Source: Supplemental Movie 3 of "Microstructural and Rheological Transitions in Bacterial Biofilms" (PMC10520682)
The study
The authors grow biofilms of Pantoea sp. YR343, a rod-shaped bacterium from poplar roots, using wild type (WT) and ΔUDP, a transposon mutant in an operon for making and exporting an exopolysaccharide. They compare how cells are arranged and how the biofilms respond to shear, for each strain alone and for mixtures.

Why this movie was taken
It shows a co-culture, WT to ΔUDP inoculated at 1:10, growing between a 1.5% agarose pad (M9 medium with glucose) and a coverslip, a confined, roughly 2D geometry. Single panel, phase contrast, 60X oil objective; cells look dark. There is no fluorescent marker, so colour does not tell the two strains apart. The printed clock runs from 0 to 600 minutes over 61 frames, about 10 min per frame; the methods instead state 5 min intervals for 6 h, so the true timing is unsure. Scale bar 25 µm.

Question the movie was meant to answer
How are cells arranged within colonies of the mixed strains, and does this arrangement change over time or differ between places?

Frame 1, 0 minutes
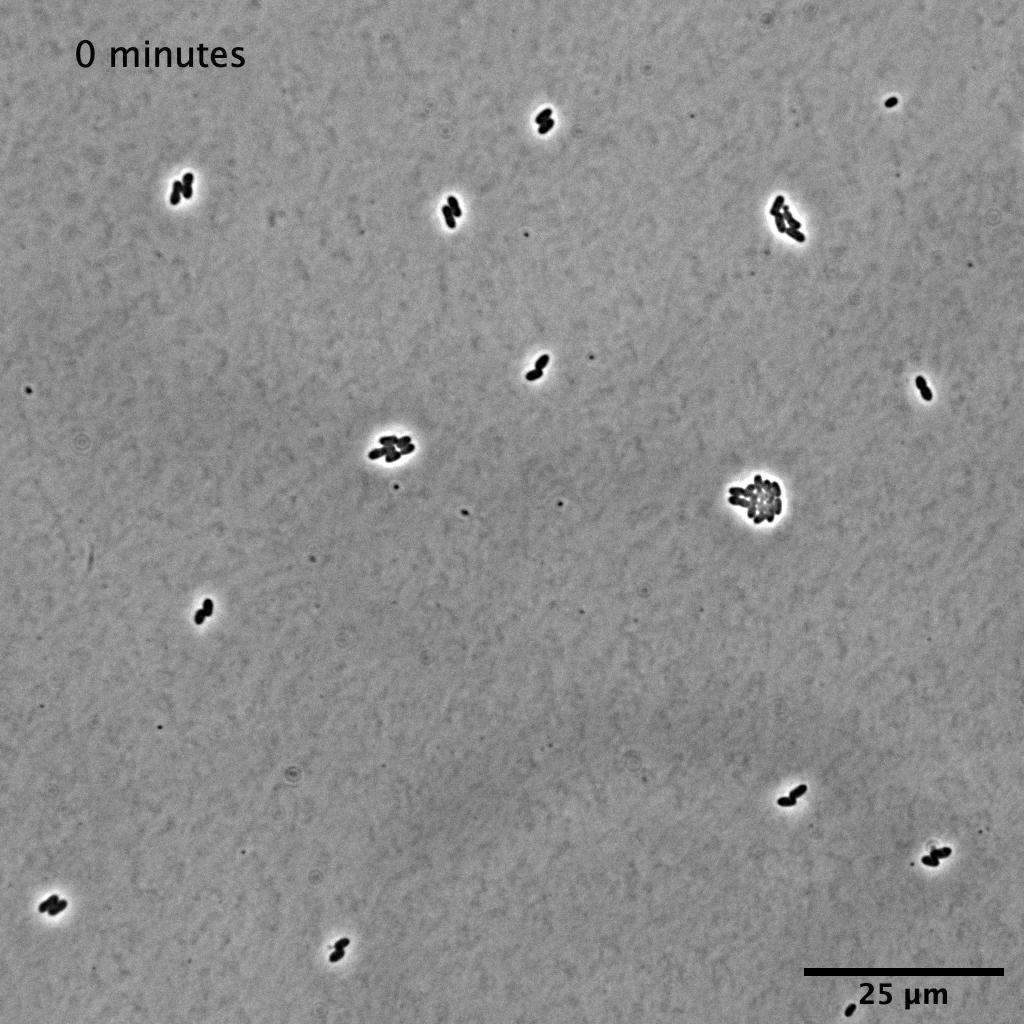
Rod-shaped Pantoea cells are starting microcolonies in the thin space between agarose and glass, where glucose from the pad feeds their growth. Each rod elongates, divides across its middle and pushes on its neighbours, so with little room to move vertically, colonies should at first spread as a single layer. Cell arrangement then depends on growth pressure, friction, and how strongly cells stick along their sides or at their poles. Exopolysaccharide can alter those contacts; WT makes it, while the ΔUDP mutation disrupts an operon for its production and export. The effect need not be simply less sticking: a UDP transposon mutant of this strain made less pellicle but more biofilm on vinyl (PMC8294551). The experiment asks how cells pack when the two are mixed. At 1:10, most founders should be ΔUDP, but no individual cell can be assigned to a strain here.

The population is sparse and at an early stage. Most founders are pairs or groups of about four short rods, roughly 2 µm long; two are single, and two groups already hold about six to eight. Several pairs are bent at their junction or lie side by side, suggesting that daughters are already sliding past one another after division instead of staying in chains. One compact cluster of about 20 cells is one to three divisions ahead of the other groups; it could have been deposited as an aggregate, have started growing earlier, or both. Wide gaps mean colonies do not yet touch.

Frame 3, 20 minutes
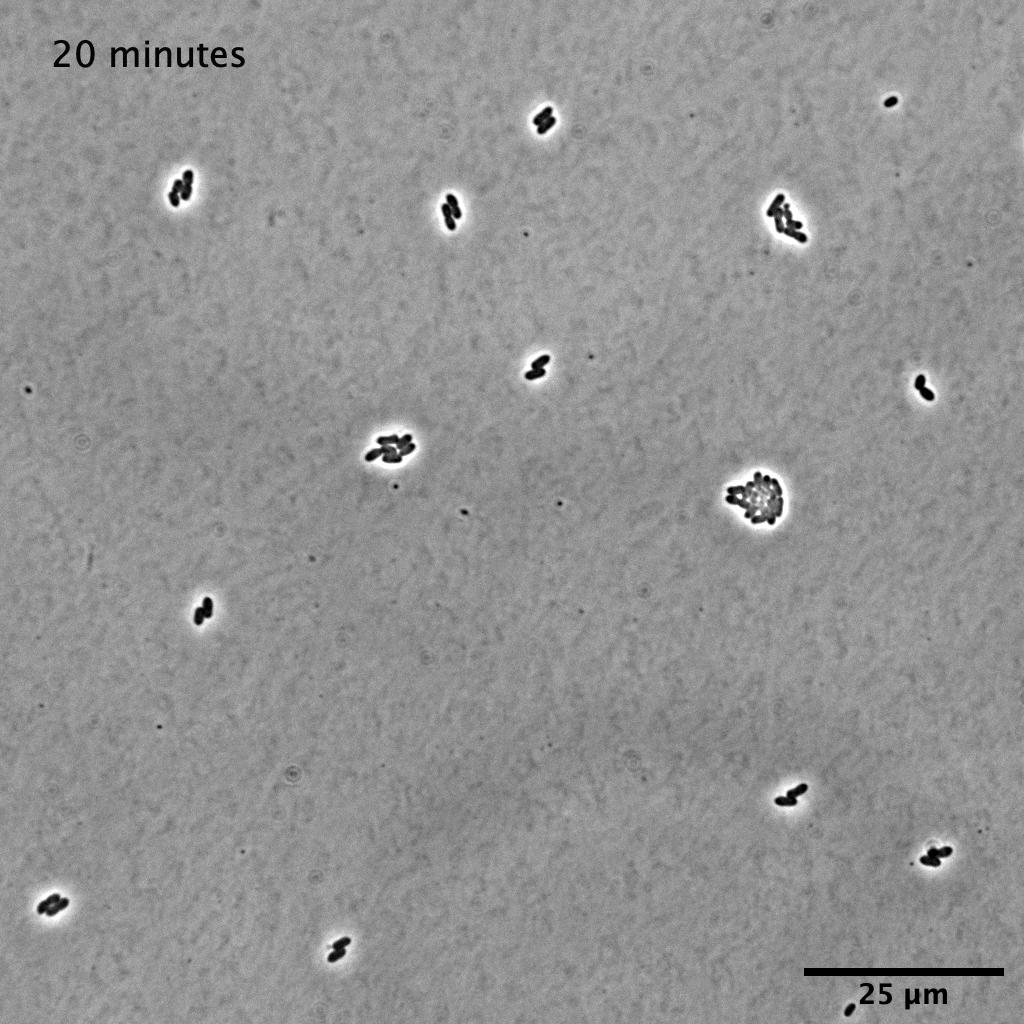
The cells are elongating and the daughters are folding alongside each other, but 20 minutes is too short for most to complete a division. Rods in most groups lengthen slightly, and the large cluster widens by roughly a tenth while keeping small gaps among its cells. In the central pair, daughters that met nearly end to end now overlap along their sides, and the nearly straight pair nearest the right edge bends sharply at its junction. In the upper-left group one rod kinks at a mid-cell constriction it already had, probably a division site giving way. Growth against surface friction probably buckles these pole contacts, with side adhesion perhaps holding the cells once they touch; this movie cannot separate the two, or link either to strain.

Groups stay in place, so growth, not swimming, is rearranging them. Of the two single cells, the upper-right one lengthens very slightly, from about 1.7 to 1.8 µm, and may be starting slowly; the bottom one does not change and may be lagging or nonviable.

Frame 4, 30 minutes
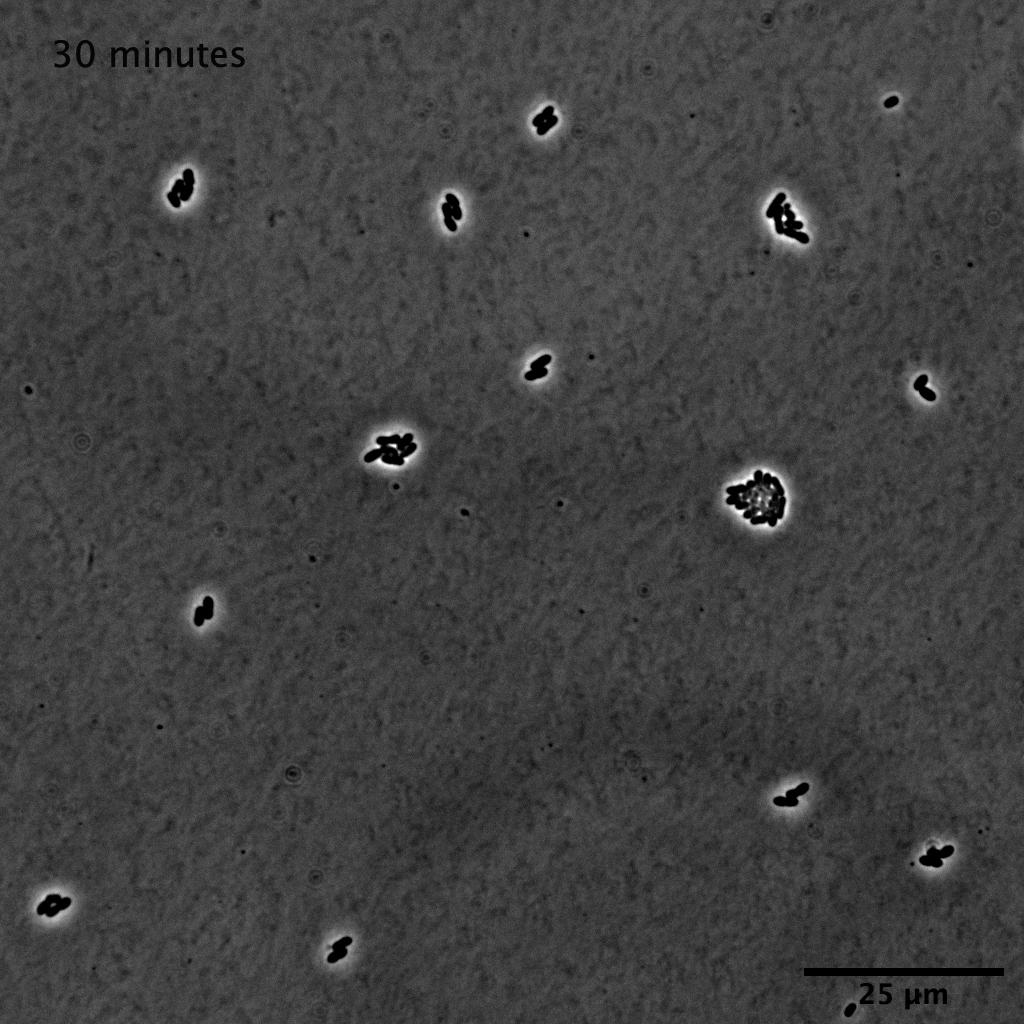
The rods keep growing in place, and the clearest response is in the four-cell groups, where paired rods begin to bow apart at their middles. In the top group and the one near the lower-left corner, two rods that lay flush, each with a mid-cell constriction, now surround a small central gap. Each rod is probably bending at its division site: the daughters elongate against surface friction and their neighbours, and the young junction between them gives way first. Whether separation is complete can't be seen.

The right-hand pair yields the same way and fast, its two cells closing from an angle of about 120° to about 90° in ten minutes. The central pair overlaps slightly more along its sides. Larger groups keep their arrangement and expand barely, if at all. The whole image has darkened, so the apparently thicker, blacker cells are not evidence of swelling or added mass, and growth of the single cells cannot be judged over this step. No behaviour yet separates WT from ΔUDP.

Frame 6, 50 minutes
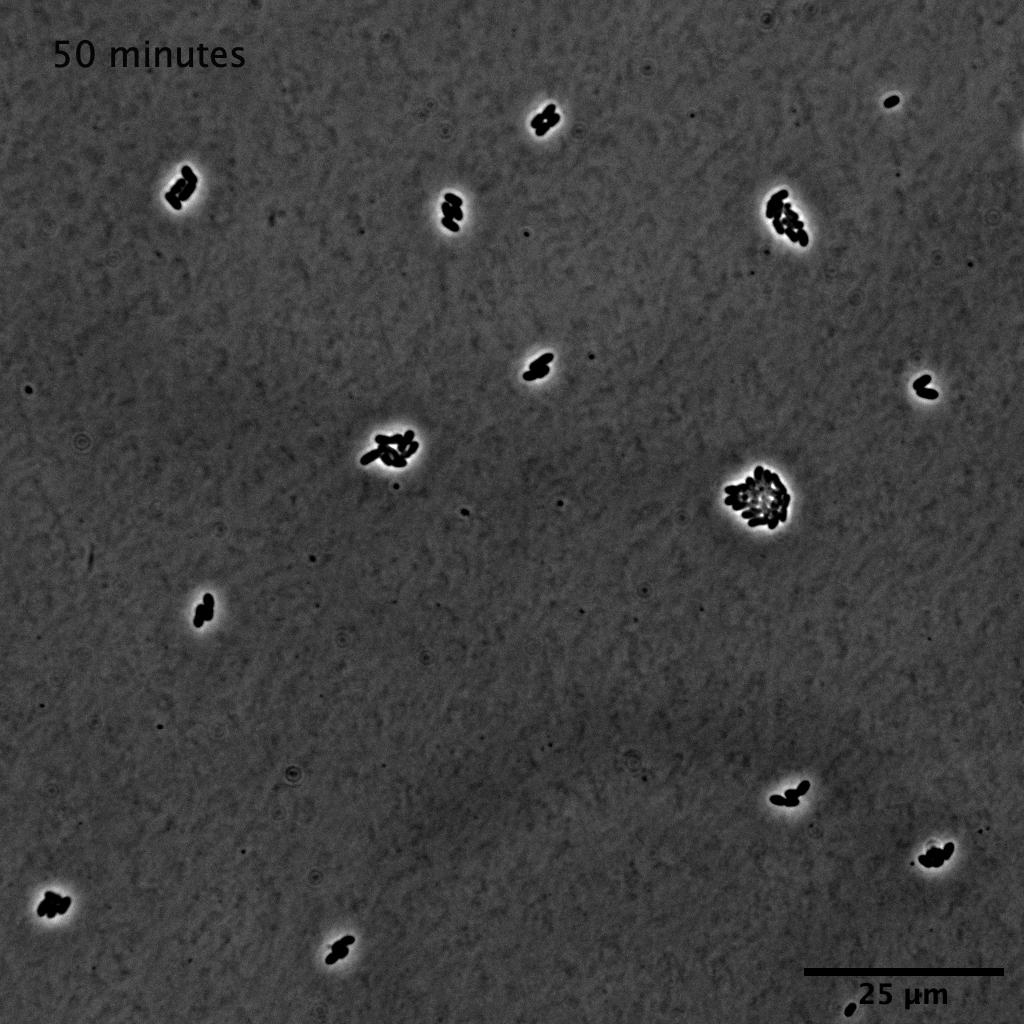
Growing daughters are now pivoting at their young junctions and folding side by side, so pole-to-pole pairs are turning into compact patches. The right-edge pair closes from a wide bend into a narrow V, and in the upper-right group the lower arm swings inward, turning an open wedge into an elongated raft. In the four-cell group left of the top one, the end cells tilt across the original axis. Elongation against surface friction probably supplies the torque; side adhesion could help close the gaps.

The outcome varies: the top group keeps its central gap, while the lower-left group has filled its own, so that opening was only a passing stage there. The irregular group left of centre pushes one rod outward and stays loosely packed. The large cluster widens slightly, with gaps persisting inside. The upper-right single cell is growing, though slowly, from about 2.0 to 2.2 µm, while the bottom one stays the same length. These differences could reflect strain or simply starting geometry.

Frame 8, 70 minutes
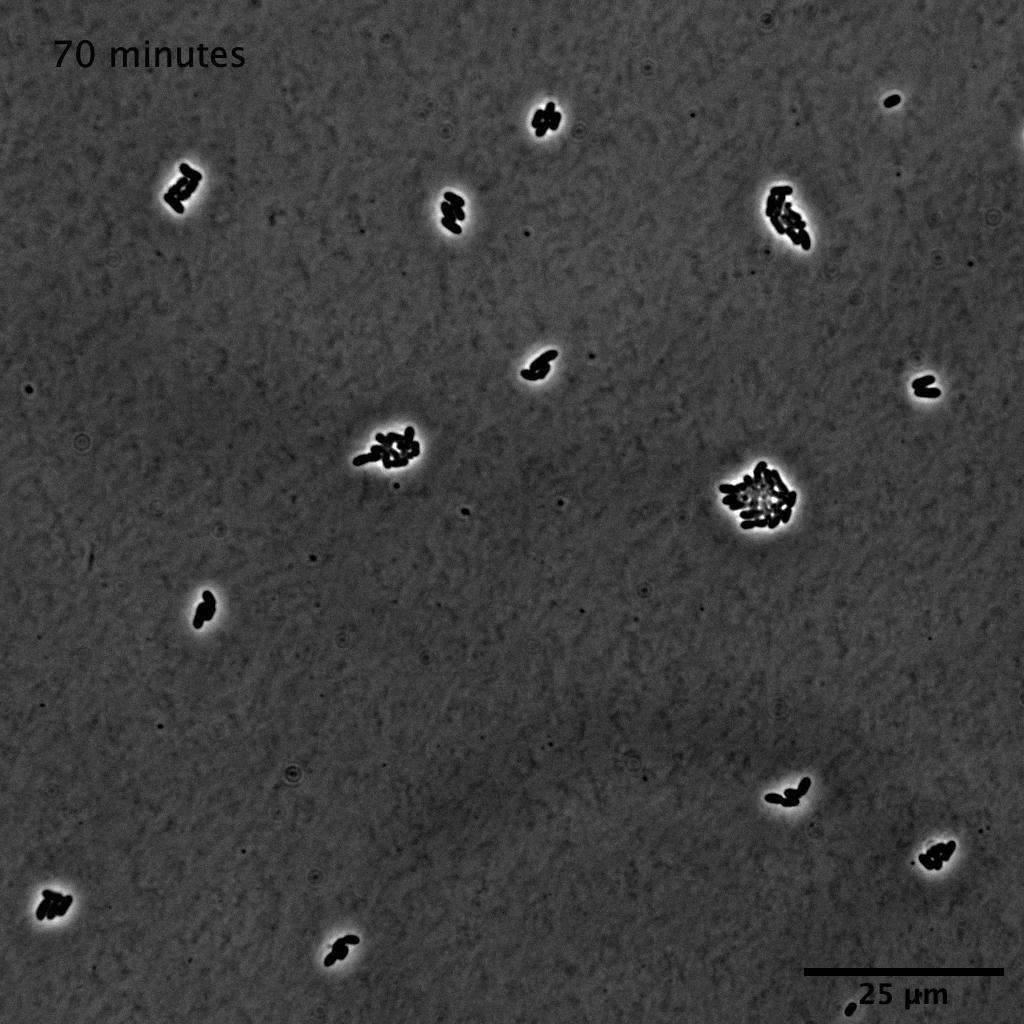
Growing daughters are settling into side-by-side rows, which suggests that sliding past one another now costs less than pushing further apart end to end. The top group loses most of its central gap as its four rods shift into a staggered bundle, so that gap was temporary too, not the lasting difference noted earlier. The right-edge pair folds from a V to nearly parallel, and most rods in the lower-left group now stand in a row. Friction, confinement and side adhesion could each favour this packing.

Folding is not universal. End cells in the upper-left group turn further across its axis, giving a Z shape, while the three-part chain at lower right stays open and lengthens. The large cluster gains about a fifth in area, with several rim rods pointing outward, probably pushed by growth inside it; its pale core may hold gaps or cells tilted out of plane. The upper-right single cell keeps lengthening slowly, to about 2.3 µm, so it is alive; the bottom one remains inactive. Mixed outcomes still cannot be assigned to strain.

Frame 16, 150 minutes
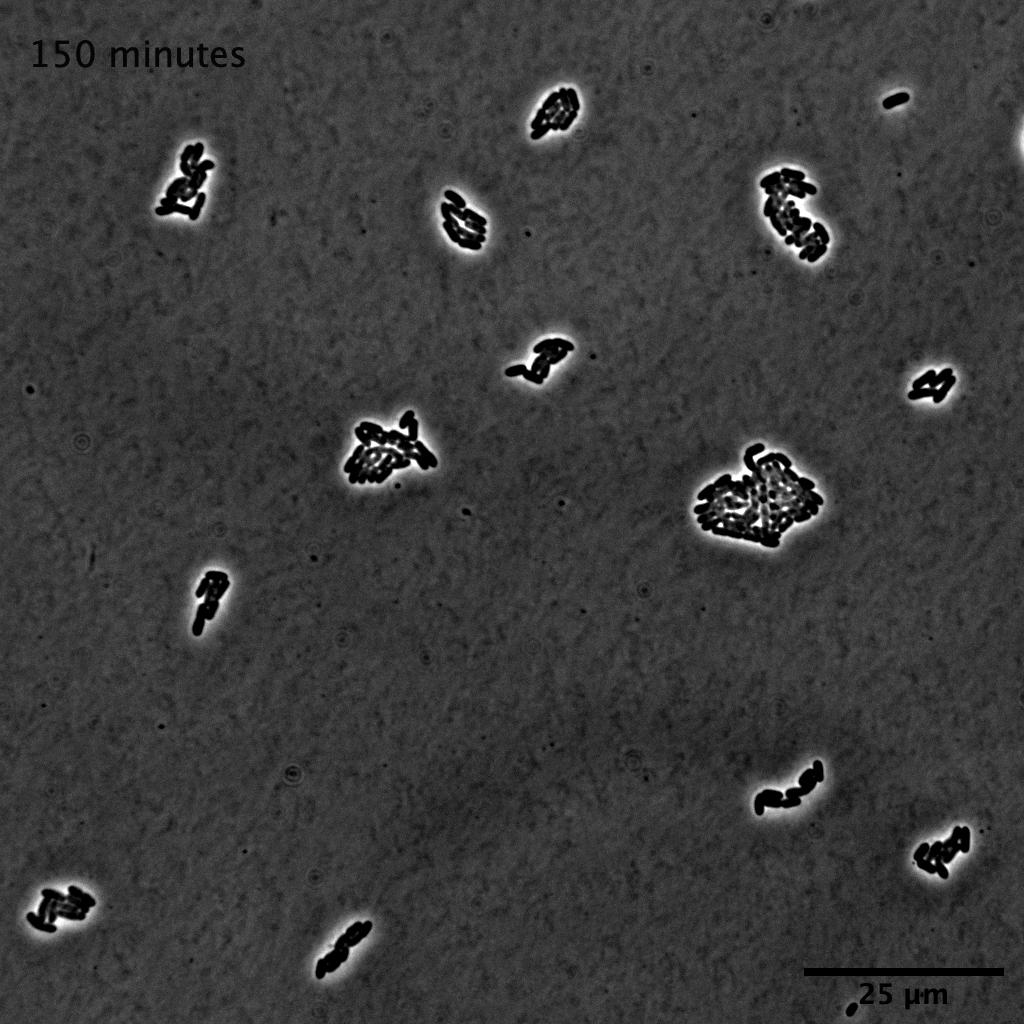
Most colonies have grown about 2.5-fold in area, a little over one round of growth and division, and the new cells are forming small side-by-side domains whose orientations differ within a colony. The right-edge pair becomes about four rods, and the large cluster keeps pace with the small groups, giving a doubling time of just over 60 minutes throughout if the printed clock is right. The top group grows into a compact, aligned bundle, and the loose group left of centre now includes a neat rank of parallel rods. The upper-right raft instead curves into a crescent as its end cells turn crosswise, probably buckling under its own growth.

In the large cluster, many formerly outward-pointing rim rods now lie along the edge, while dot-like cells inside may be tilting upright or overlapping. The lower-right chain still elongates as a chain, so folding remains optional. The upper-right single cell has lengthened from about 2.3 to 3.4 µm without dividing, roughly half the colonies' rate, so it is a slow starter; the bottom one remains unchanged. Strain cannot be assigned, and the near-equal growth of the colonies offers no hint of it.

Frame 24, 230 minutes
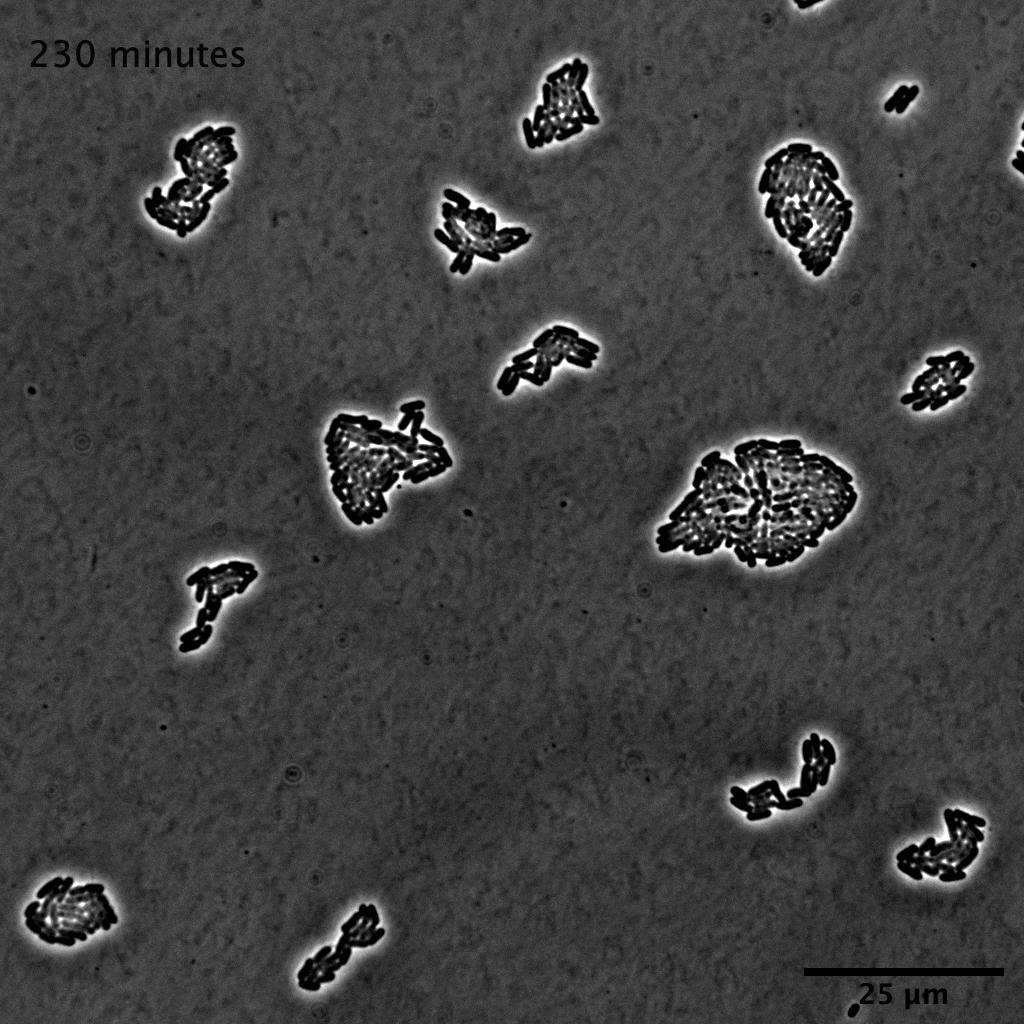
The colonies complete roughly another doubling, and each growing branch tends to become its own small raft. The lower-right chain and the bottom chain, which had stayed linear, now carry side-by-side patches at both ends joined by narrow waists. Folding was therefore delayed there, at least locally, rather than avoided as earlier notes suggested. The late-starting upper-right cell divides and its daughters slide alongside each other, so side contact can arise within one lineage and needs no mixing of strains.

Larger colonies fill inward. The crescent closes its hollow into an oval ringed by edge-parallel rods, and the large cluster absorbs its protruding upper rod while pushing out a wedge of aligned rods at lower left. Compaction can reverse: the bundle left of the top group splays into arms, probably because growth pressure exceeds side cohesion. Dark, dot-like cells inside the large cluster may be tilted or overlapping. The bottom single cell remains inactive, and strain is still unassignable.

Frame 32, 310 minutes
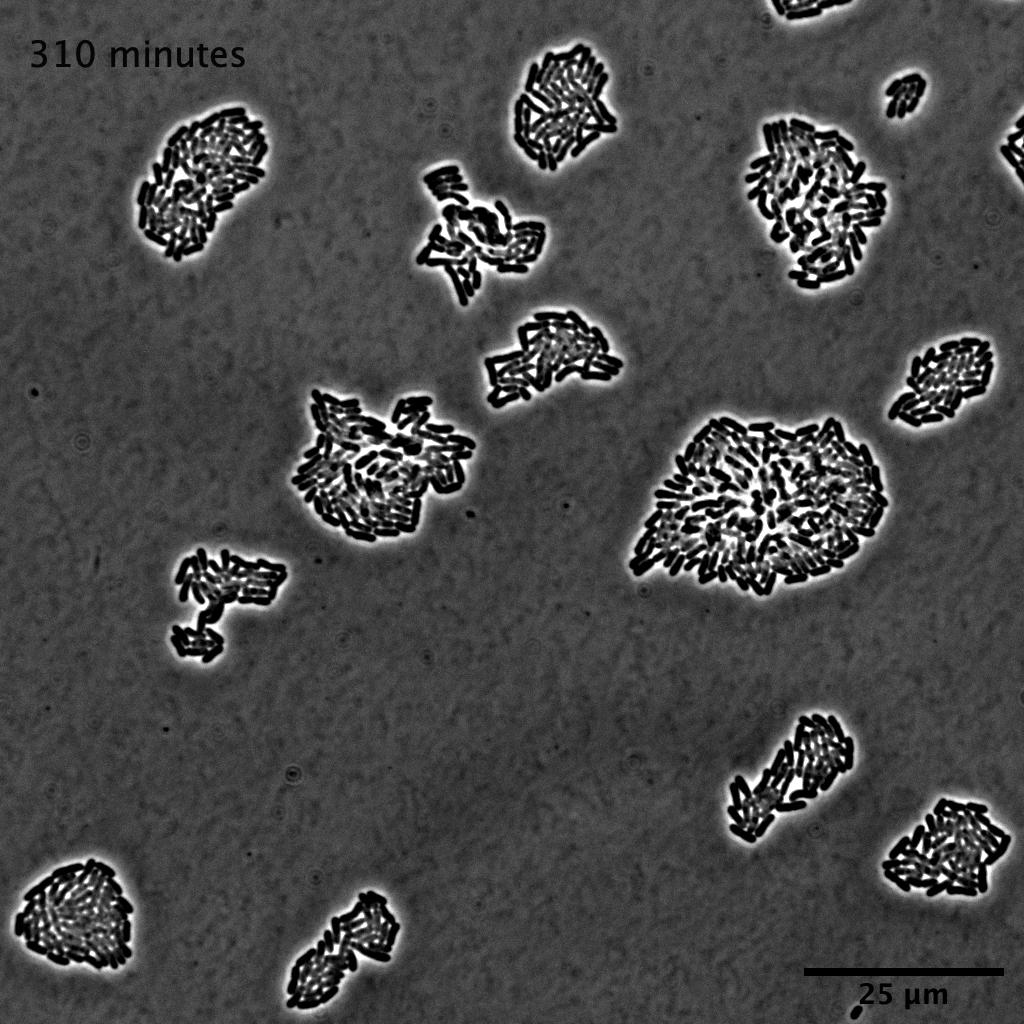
The colonies complete about another doubling, and the two most crowded ones reorganize at their rims. In the large cluster, which nearly doubles in area, rods along the left and lower edges swing from edge-parallel to outward-pointing, giving a rough aster around a pale core with dot-like cells. The upper-right oval then loosens similarly, so its edge-parallel rim was only a passing stage. Outward flow from interior growth probably turns the rods, and tilted core cells may add to it; sharper focus may exaggerate the gaps. The lower-left colony stays compact with a mostly edge-parallel rim, so arrangement differs between colonies, possibly through size, founding geometry or strain.

Smaller groups keep folding: the lower-right chain's two arms swing together into one elongated colony, while the left chain keeps its narrow waist. In the splayed group, a protruding end cell's progeny become a rank of parallel rods, showing rafts can re-form locally after the parent bundle opens.

